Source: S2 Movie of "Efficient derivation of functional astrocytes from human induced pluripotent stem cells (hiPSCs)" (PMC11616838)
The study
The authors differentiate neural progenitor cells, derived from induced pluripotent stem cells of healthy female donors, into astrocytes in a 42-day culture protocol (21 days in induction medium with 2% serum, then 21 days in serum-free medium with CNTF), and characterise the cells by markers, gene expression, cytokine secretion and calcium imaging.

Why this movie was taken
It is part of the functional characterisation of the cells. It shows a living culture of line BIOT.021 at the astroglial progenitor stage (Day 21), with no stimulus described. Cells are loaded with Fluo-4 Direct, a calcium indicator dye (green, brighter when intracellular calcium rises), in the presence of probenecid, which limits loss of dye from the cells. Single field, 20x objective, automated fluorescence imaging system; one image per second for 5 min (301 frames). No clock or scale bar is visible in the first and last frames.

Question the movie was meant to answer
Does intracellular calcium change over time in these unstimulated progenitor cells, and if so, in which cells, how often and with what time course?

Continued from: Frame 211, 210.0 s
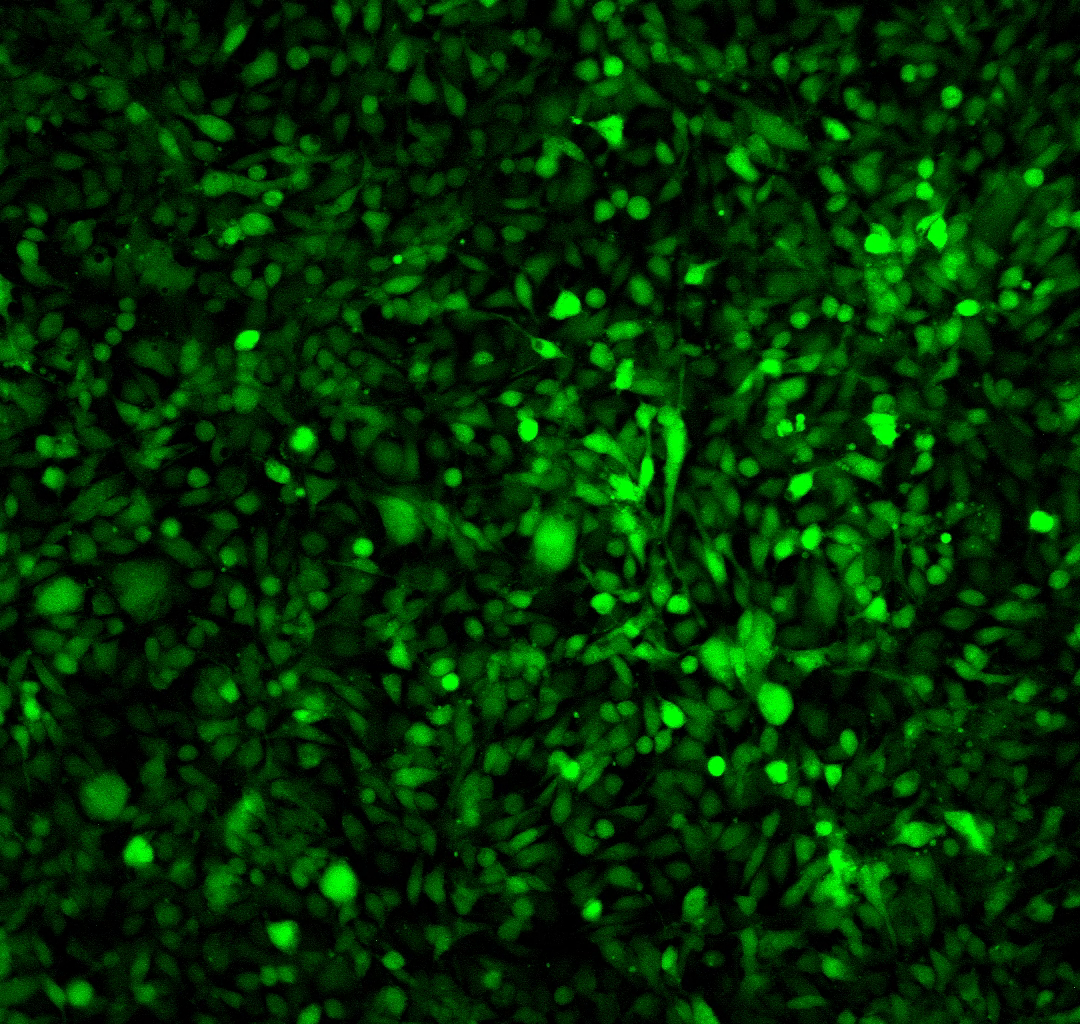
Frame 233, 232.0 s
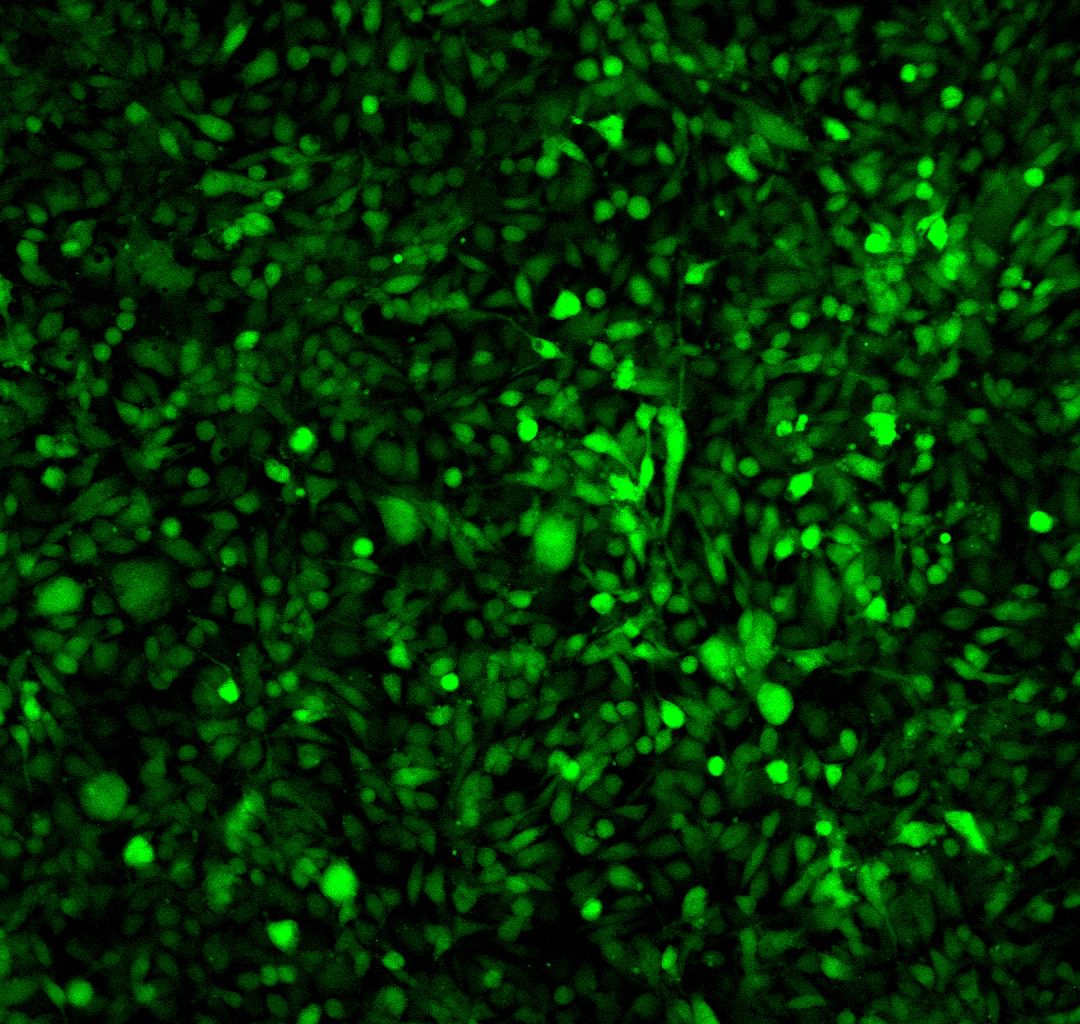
Spontaneous firing continues, but recovery is now prominent, as several progenitors clear the calcium raised around 200-210 s. The three cells beyond the long tapering cell fall at different rates: the elongated and broader ones pass half recovery near 216-219 s, the compact one near 221 s, so a shared onset did not impose a shared clearance. A small cell farther out recovers over about 220-230 s, and a cell in the column of compact cells stays high to about 224 s and is still falling at 232 s. Differences in IP3 production, calcium entry or pumping could explain this spread.

The broad cell that fired at 122 s fires again, rising over 214-220 s and mostly recovered by 232 s, without recruiting its neighbours. A small cell elsewhere, climbing slowly since about 200 s, rises faster after 215 s and remains bright; its thin process is now visible too, suggesting that calcium rises there as well as in the soma.

The long tapering cell and compact cells beside it have climbed slowly since about 110 s and some parts now sit at the display ceiling, so their steadiness here says little. No wave appears.

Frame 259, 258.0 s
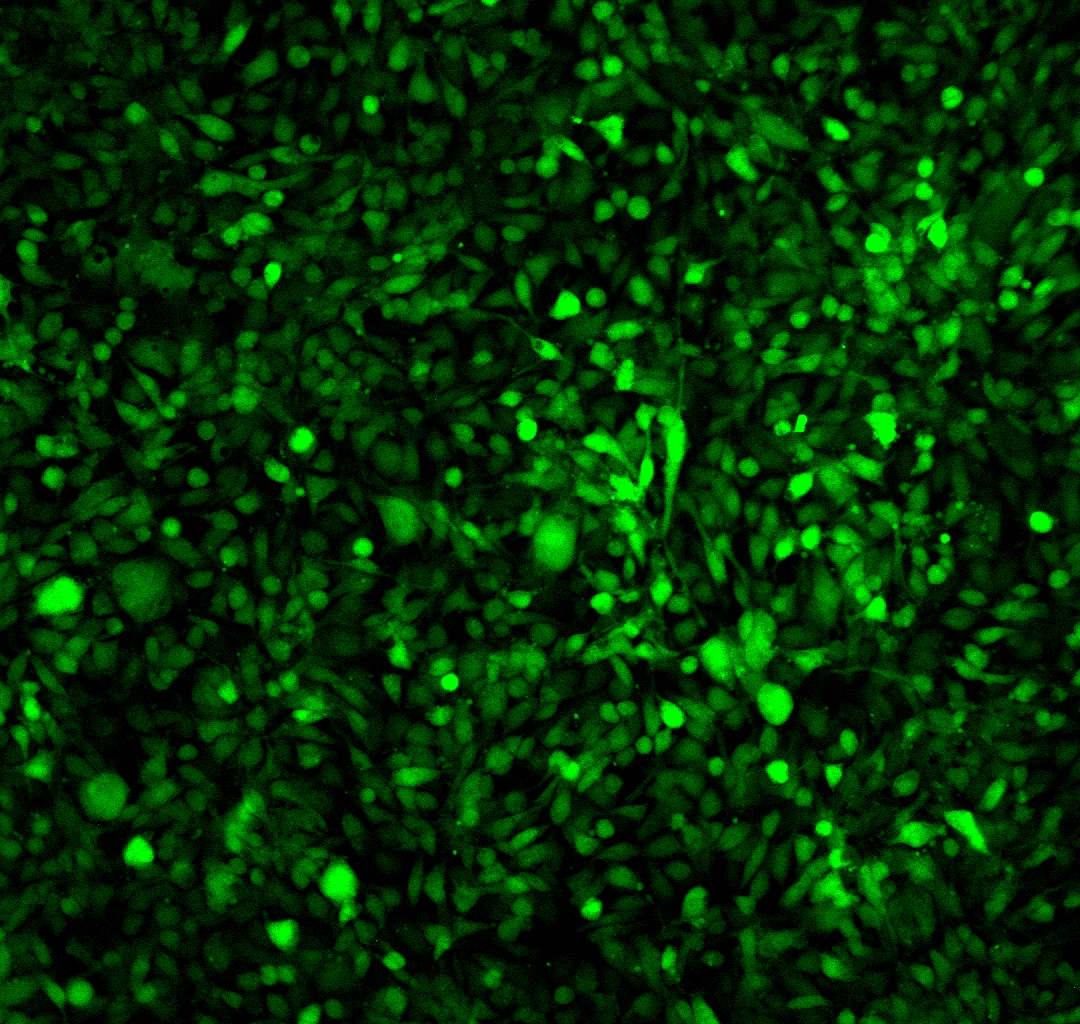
The progenitors keep firing spontaneously, and one of the persistently bright cells now shows that its calcium can change. A large rounded cell near one edge, which until now had shown only a small rise near 135 s, brightens over about 242-252 s to the display ceiling and stays there. Its earlier Fluo-4 signal was therefore not saturated, and its brightness probably reflected thickness or dye load at least in part. Its broad, dim neighbour does not follow.

The small cell with the visible process stays high to about 248 s and is still falling at 258 s, and the process fades with the soma; its transient is over 40 s long. A compact round cell below the large rounded group, high since about 195 s, falls over roughly 238-252 s, so it too held raised calcium for close to a minute.

Shorter events run alongside. A spindle cell that fired at about 121 s fires again at 244 s and is half recovered by 258 s. The elongated cell that gave the brief event near 67 s repeats it at about 252 s with the same duration of some 12-14 s. Long and short transients therefore seem to be partly properties of the individual cell, perhaps of its stores and pumps. Staggered timing, without a travelling front, again favours mostly independent triggers.

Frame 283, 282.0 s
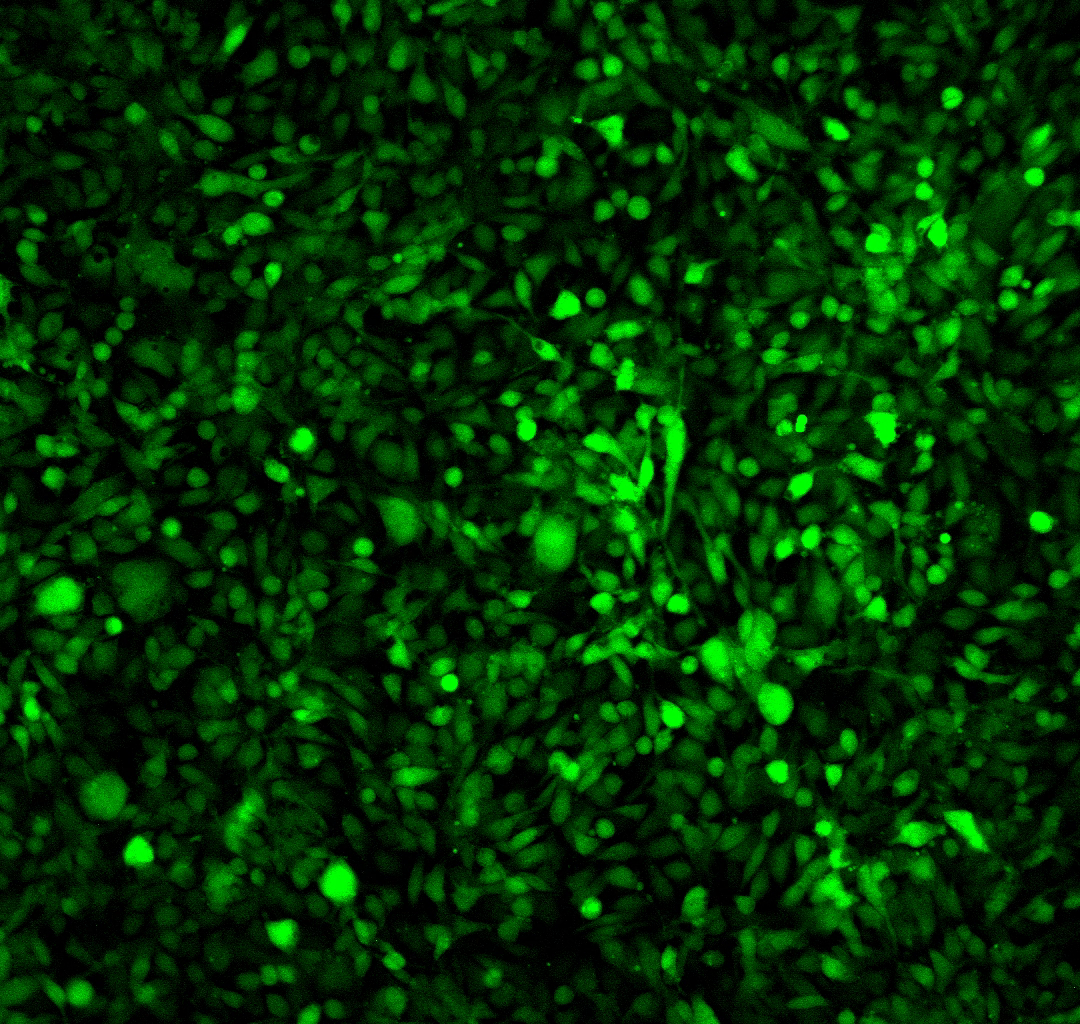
Clearance again outweighs new firing, and the large rounded cell near the edge begins to recover: it is still at the display ceiling to about 265 s but lower by 282 s. That reversal supports a real calcium transient on top of its thicker or dye-rich baseline. Several spindle and small round cells that were raised at 258 s return toward rest, some within about 8 s and others over nearer 20 s. Because the quiet cells keep or slightly increase their signal, bleaching or dye loss cannot easily explain these selective falls.

Below the long tapering cell, the alternating pair continues. The compact round cell goes from dim at 264 s to bright at 272 s, its third transient after those near 105 and 199 s, while the spindle-shaped cell touching it, which had risen again more weakly to a peak near 263 s, is dimming by 282 s. Their order is less clean this time, with both raised together for some seconds, so a local ATP or IP3 link remains possible but unproven.

A small round cell beside the broad, dim cell brightens over 270-276 s without recruiting it, and the edge spindle cell that fired near 77 and 167 s rises for the third time over 268-274 s. No wave joins them, so mostly independent triggers still fit best.

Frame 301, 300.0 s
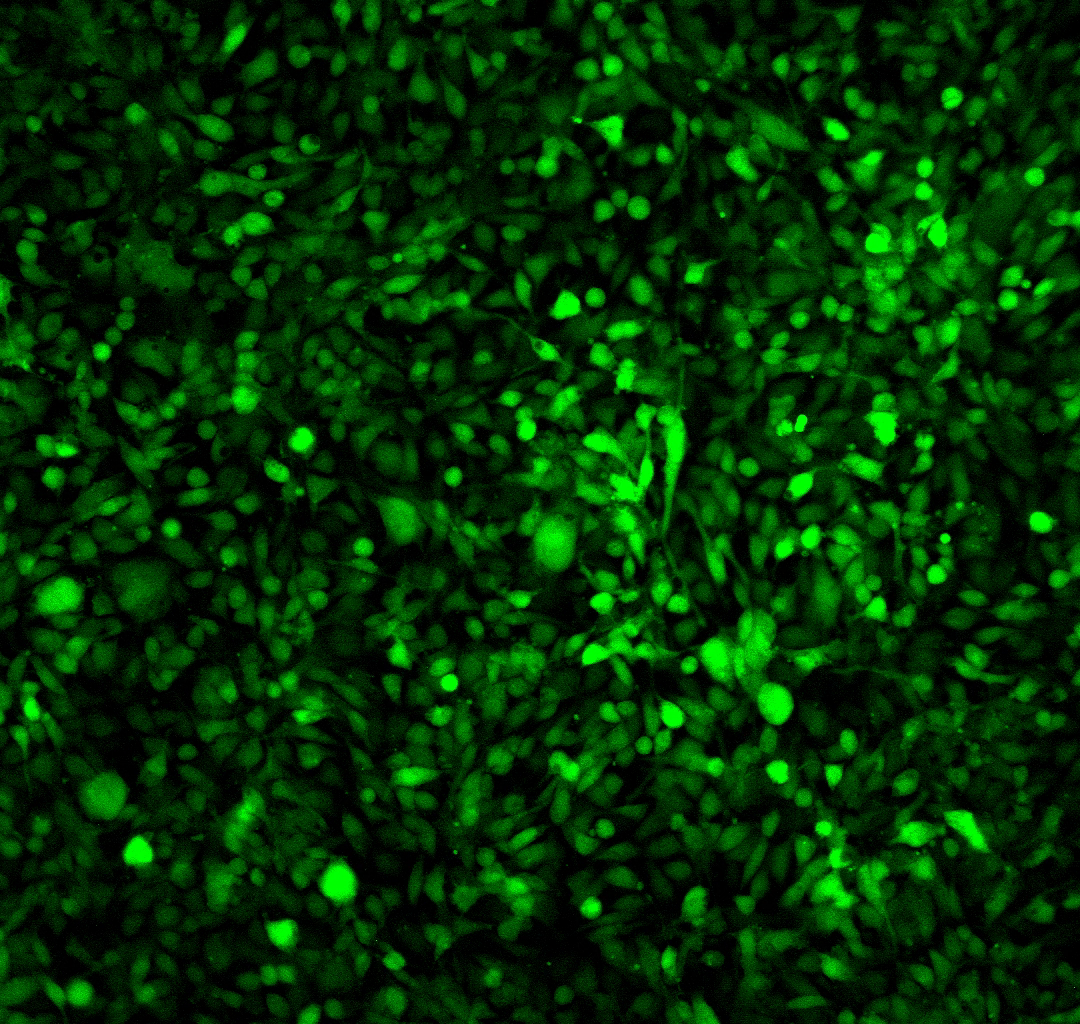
The progenitors are still signalling when the recording ends, and clearance and new firing now run side by side. The small round cell beside the broad, dim cell falls over about 284-292 s, a transient of roughly 18 s, and the edge spindle cell ends its third transient over about 284-294 s. The large rounded cell dims further but is still above its dye-rich baseline. The compact member of the alternating pair below the long tapering cell starts to fade while other nearby cells are rising, though this overlap does not prove communication.

Elsewhere, a triangular cell rises over about 290-298 s largely alone, whereas a small patch of adjoining cells brightens late, perhaps through gap junctions or ATP. Neither event has resolved.

Over five minutes, about one in ten of these unstimulated cells produced a clear, completed transient, typically 18-32 s long at half height, mostly singly or in small groups and without a field-wide wave. About a third of those active cells fired again, usually after 65-125 s, so the pattern is partly recurrent. IP3-receptor release followed by SERCA uptake and export is a likely mechanism, but untested here.

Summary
These astroglial progenitors keep cytosolic calcium low and, without an applied stimulus, occasionally let it rise and then clear it. Firing begins at once: a broad cell in the central cluster rises and recovers within the first 24 s, and a few edge cells follow. It then becomes more frequent, from about 2 new transients per 20 s in the first minute to over 20 per 20 s at 160-220 s, and continues to the end. Most rises take seconds to tens of seconds, and transients typically last 18-32 s at half height, with extremes near 12 s and about a minute. About a third of active cells fire again. Most cells stay quiet, and no wave crosses the layer. Known astroglial biology suggests IP3-receptor release from the endoplasmic reticulum, possibly with calcium entry, then SERCA uptake and export, but none of this was tested here. Many persistently bright cells show no transient, so brightness alone does not mean signalling.

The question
Yes, intracellular calcium changes in these unstimulated progenitors. About 170 clear, completed transients occurred in some 120 of roughly 1,100 cells, in spindle, compact round and broad shapes alike; weak, brief, very long or unfinished events are missed, so this is a lower bound. Some 36 cells fired two or more times, mostly 65-125 s apart. A few were fairly regular: one spindle cell peaked at 46, 114, 189 and 258 s. Cells tended to keep their own duration from one event to the next. Peak size is less certain, since nearly a fifth of events reach the display ceiling, and the indicator is not ratiometric. Cell identity would need markers.

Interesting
1. Firing became several times more frequent after the first minute, while even quiet cells brightened by about 15% from 100 s to the end. The paper's matching recording of the other line's progenitors shows the same two trends; the same line's mature astrocytes show an increase in firing that is weaker and less steady. Light exposure, warming or settling of the plate, or slow dye activation could contribute. Confidence in the trend is high, in any cause low. Test with lower light doses and recording after a dark pause.

2. Below the long tapering cell, one touching pair alternated: the compact cell fired near 105, 199 and 275 s and its spindle-shaped neighbour near 160 s and, weakly, 263 s. Beyond the tapering cell, three close cells rose within about 3 s near 200 s. Across the field, nearby cells started together only slightly more often than shuffled times predict. Confidence in local coupling is low. Block P2 receptors or gap junctions separately; note that probenecid inhibits pannexin-1, a route for ATP release, and directly blocks human P2X7 receptors [PMC3966854], so it could mask coupling.

3. The dye itself might shape this activity. In suprachiasmatic neurons, Fluo-4 or BAPTA loading induced slow calcium spikes lasting tens of seconds that a protein sensor alone rarely showed [PMC2835761]. Whether that applies to these glial progenitors is unknown, so confidence is low. Repeat with a genetically encoded sensor and with several dye doses.

